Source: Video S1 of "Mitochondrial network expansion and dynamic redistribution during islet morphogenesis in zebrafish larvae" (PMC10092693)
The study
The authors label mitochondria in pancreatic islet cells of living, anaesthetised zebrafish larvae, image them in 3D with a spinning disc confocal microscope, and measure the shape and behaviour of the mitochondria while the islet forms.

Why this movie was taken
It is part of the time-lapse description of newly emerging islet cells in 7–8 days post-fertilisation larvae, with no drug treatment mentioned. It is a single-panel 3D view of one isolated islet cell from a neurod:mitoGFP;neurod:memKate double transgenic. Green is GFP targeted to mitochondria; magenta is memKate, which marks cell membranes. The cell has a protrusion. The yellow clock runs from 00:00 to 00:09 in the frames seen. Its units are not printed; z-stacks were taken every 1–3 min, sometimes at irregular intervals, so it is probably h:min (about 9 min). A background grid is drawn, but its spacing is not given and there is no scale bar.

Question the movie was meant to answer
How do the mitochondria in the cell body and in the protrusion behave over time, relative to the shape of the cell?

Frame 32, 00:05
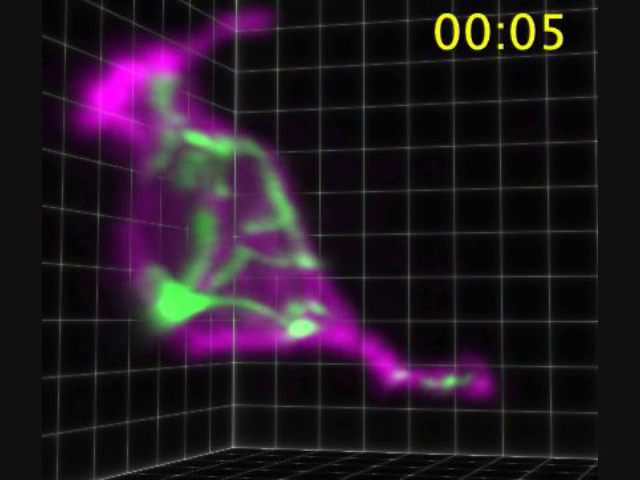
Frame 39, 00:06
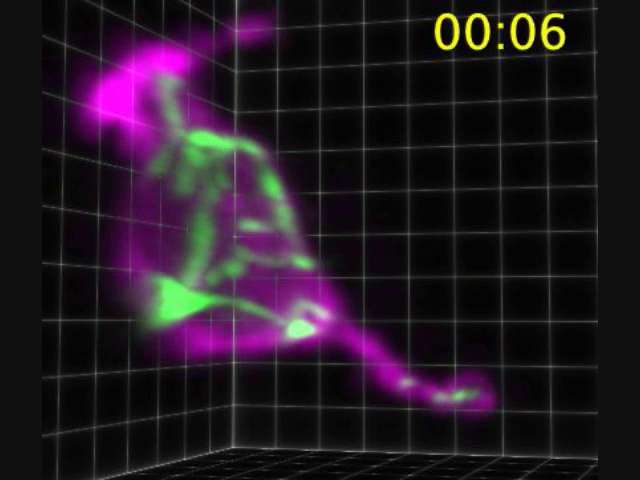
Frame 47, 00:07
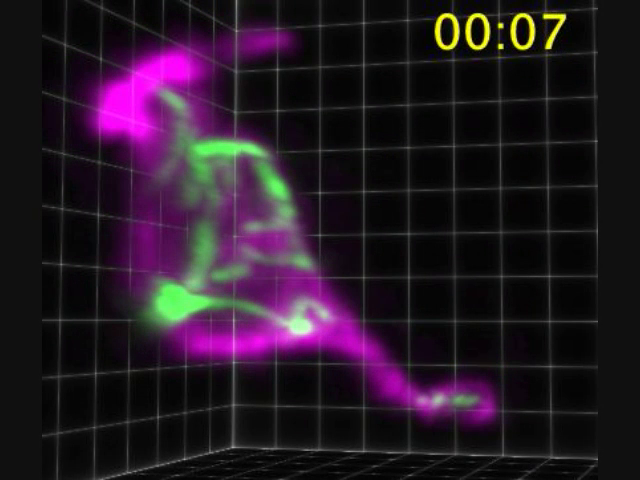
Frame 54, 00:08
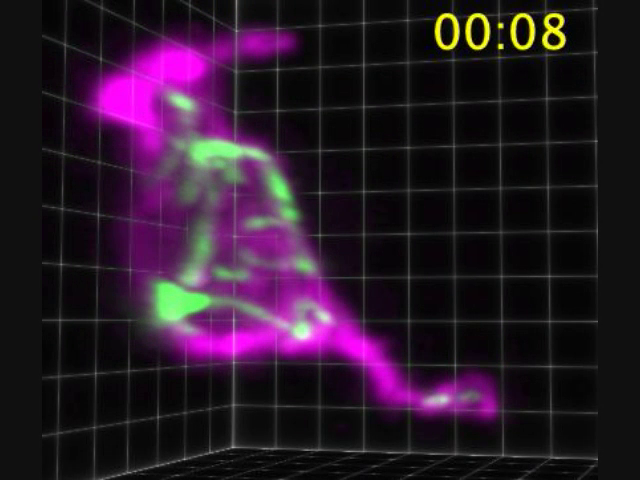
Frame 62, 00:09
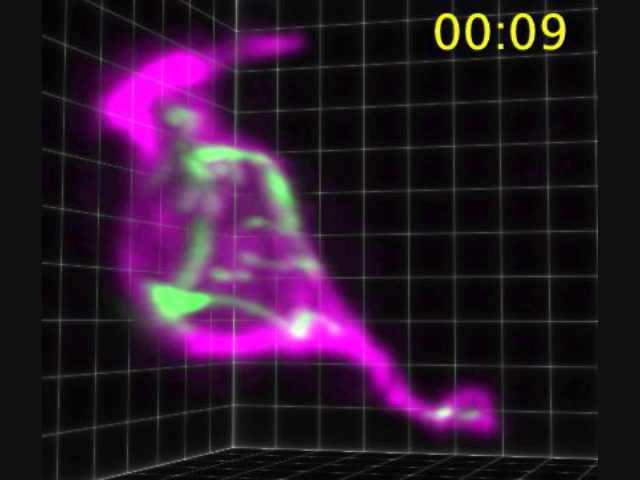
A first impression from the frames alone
A mitochondrion parked at the shaft's elbow leaves it and moves on to the tip swelling. Seen: at 00:03-00:05 the small shaft mitochondrion sits at the elbow, where the thick memKate shaft steps down to a thinner one. The elbow then stays at nearly the same distance along the process, while the mitochondrion lies just at it at 00:06, past it at 00:07 and clearly beyond it at 00:08-00:09, by roughly one grid square. Inference: the elbow gives an internal membrane landmark, so this is stronger evidence for movement relative to the process than distance to the tip. The pause and later departure suggest a docking site or a narrowing that holds organelles. The identity of the organelle across time points is inferred.

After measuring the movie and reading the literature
Mitochondrion and shaft bend move outward together
In one zebrafish islet cell, a small mitochondrion near a bend in a long protrusion moves outward to join others near the tip, as the authors already show, but in this view the bend moves outward too, so it is neither a fixed landmark nor evidence of a docking site.

The decisive tests, 3D arc length, membrane fiducials and faster imaging, cannot be run on this rendered ten-stack movie, so mechanism is untested. What follows concerns one mitochondrion in one protrusion.

A newly formed islet cell carries a few detached mitochondria in a long protrusion. The first reader saw one wait at an elbow and then leave for the tip, and took the elbow as a fixed landmark and possible docking site.

The outward journey is real. Along the traced protrusion the mitochondrion stays at 91-97 px for four stacks, then moves to 106, 111, 123 and 145 px, and by 00:08 cannot be separated from the mitochondria nearer the tip.

The fixed elbow fails. The bend moves from about 92 to 146-148 px while protrusion length stays at 204-225 px. The same method, given a synthetic fixed bend in a swinging shaft, reads it as fixed within about 2 px. The mitochondrion lies within 9 px of the bend in 8 of 8 stacks up to 00:07, or 7 of 8 in the earlier trace. The bend sliding was one of the first reader's own refuting conditions, though met here in projection only; rotation in depth could contribute.

Some measurements favour the first reader. At 00:07 the mitochondrion is 8-9 px past the bend and 26 px past the step from thick to thin shaft, which stops advancing after 00:06. That suggests some movement relative to the membrane, over a single interval. At 00:08-00:09 the nearest spot is 24-31 px past the bend, about half to two thirds of a grid square, but it is probably a merged object, because a second fragment had appeared beside the tip mitochondrion at 00:05.

Docking at the bend is not supported. The supposed site moves, and in the one other testable movie (0 of 1) the shaft mitochondrion stays in a swelling for 59 min, with no clear mitochondrion at the kink beyond it.

The paper already shows the biology. Fig. 5A is this cell, with a rotated view in which the shaft mitochondrion shifts distally and joins the tip group, all lying in the tip swelling at 30:00. The text reports translocation toward tips and stable positions in 6 of 12 cases, and proposes both transport and anchoring. In the rotated view the mitochondrion is already distal to the bend at the start, by eye, so its coincidence with the elbow is partly a matter of viewing angle (inference). Pausing and distal accumulation are known in zebrafish axons.

What is left as new is small: bend and mitochondrion advance together in projection, once. Whether the shaft carries the organelle or motors pull it is open. Low interest.

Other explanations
1. Docking at a bend or narrowing, then release. For: stationary t0-t3; passes the calibre step at t7. Against: the supposed site moves with the organelle from t3 to t6; not seen in Video S2 (0 of 1). Not excluded if the tether itself moves. About 8%.
2. Carriage by advance or flow of the thick shaft for part of the way (t3-t6). For: co-movement with bend and step. Against: t6-t7 gain. Overlaps the leading account; about 40% as a contribution. Untested.
3. Identity swap at t6-t7. For: the t7 spot is dimmer (peak 917 against 1230) and a second blob appeared at t5. Against: series 106, 111, 123, 145 and consistent order of blobs. About 12%.
4. Viewing or drift artefact only. Against: the neck spot stays at x=294-306 and the gap to the tip group also closes in the authors' rotated view. About 5%. Rotation in depth could still account for some of the bend's apparent travel.

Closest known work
PMC10092693 (opened; source and nearest): same event, same cell, reported as distal translocation. New here: only the measurement that bend and mitochondrion advance together in projection.
PMC6751374 (opened, passages): zebrafish retinal axons in vivo; mostly anterograde mitochondria accumulate in the growth cone, with Syntaphilin docking. Same: distal movement and holding near the end. Differs: neurons, not a shaft bend.
PMC6579510 (opened, passages): zebrafish sensory axons; pauses then resumption in the same direction; stationary mitochondria act as roadblocks. Differs: neurons, pauses of seconds.
PMC12114523 (opened, passages): axon calibre in zebrafish is dynamic; its discussion links large cargo to calibre. Differs: no islet cells.
PMC11544082 (not opened, search result only): mitochondria accumulate at the distal node of Ranvier.

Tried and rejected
The first centreline followed the grid to x=597 and was discarded. Maximum-curvature bend finding was noisy. The call-18 fit used a window fixed in image x and a guide that included mitochondria; both were changed in a check, with the same result. Even the call-32 method under-reads a moving bend by up to 6 px in the synthetic control. The bend does not advance at every step: it drops 2-3 px at t7-t8 and, in the retrace, 10 px at t2-t3. Integrated green in the protrusion rises from 42k to 82k (t5) and falls to 63-65k (t8-t9), so mass conservation cannot confirm a merger. The correlation r=0.92 was not used, since both series trend outward. Fig. 5A 06:00 resembles movie 00:07 by eye; a label shift of about 1 min is unresolved.

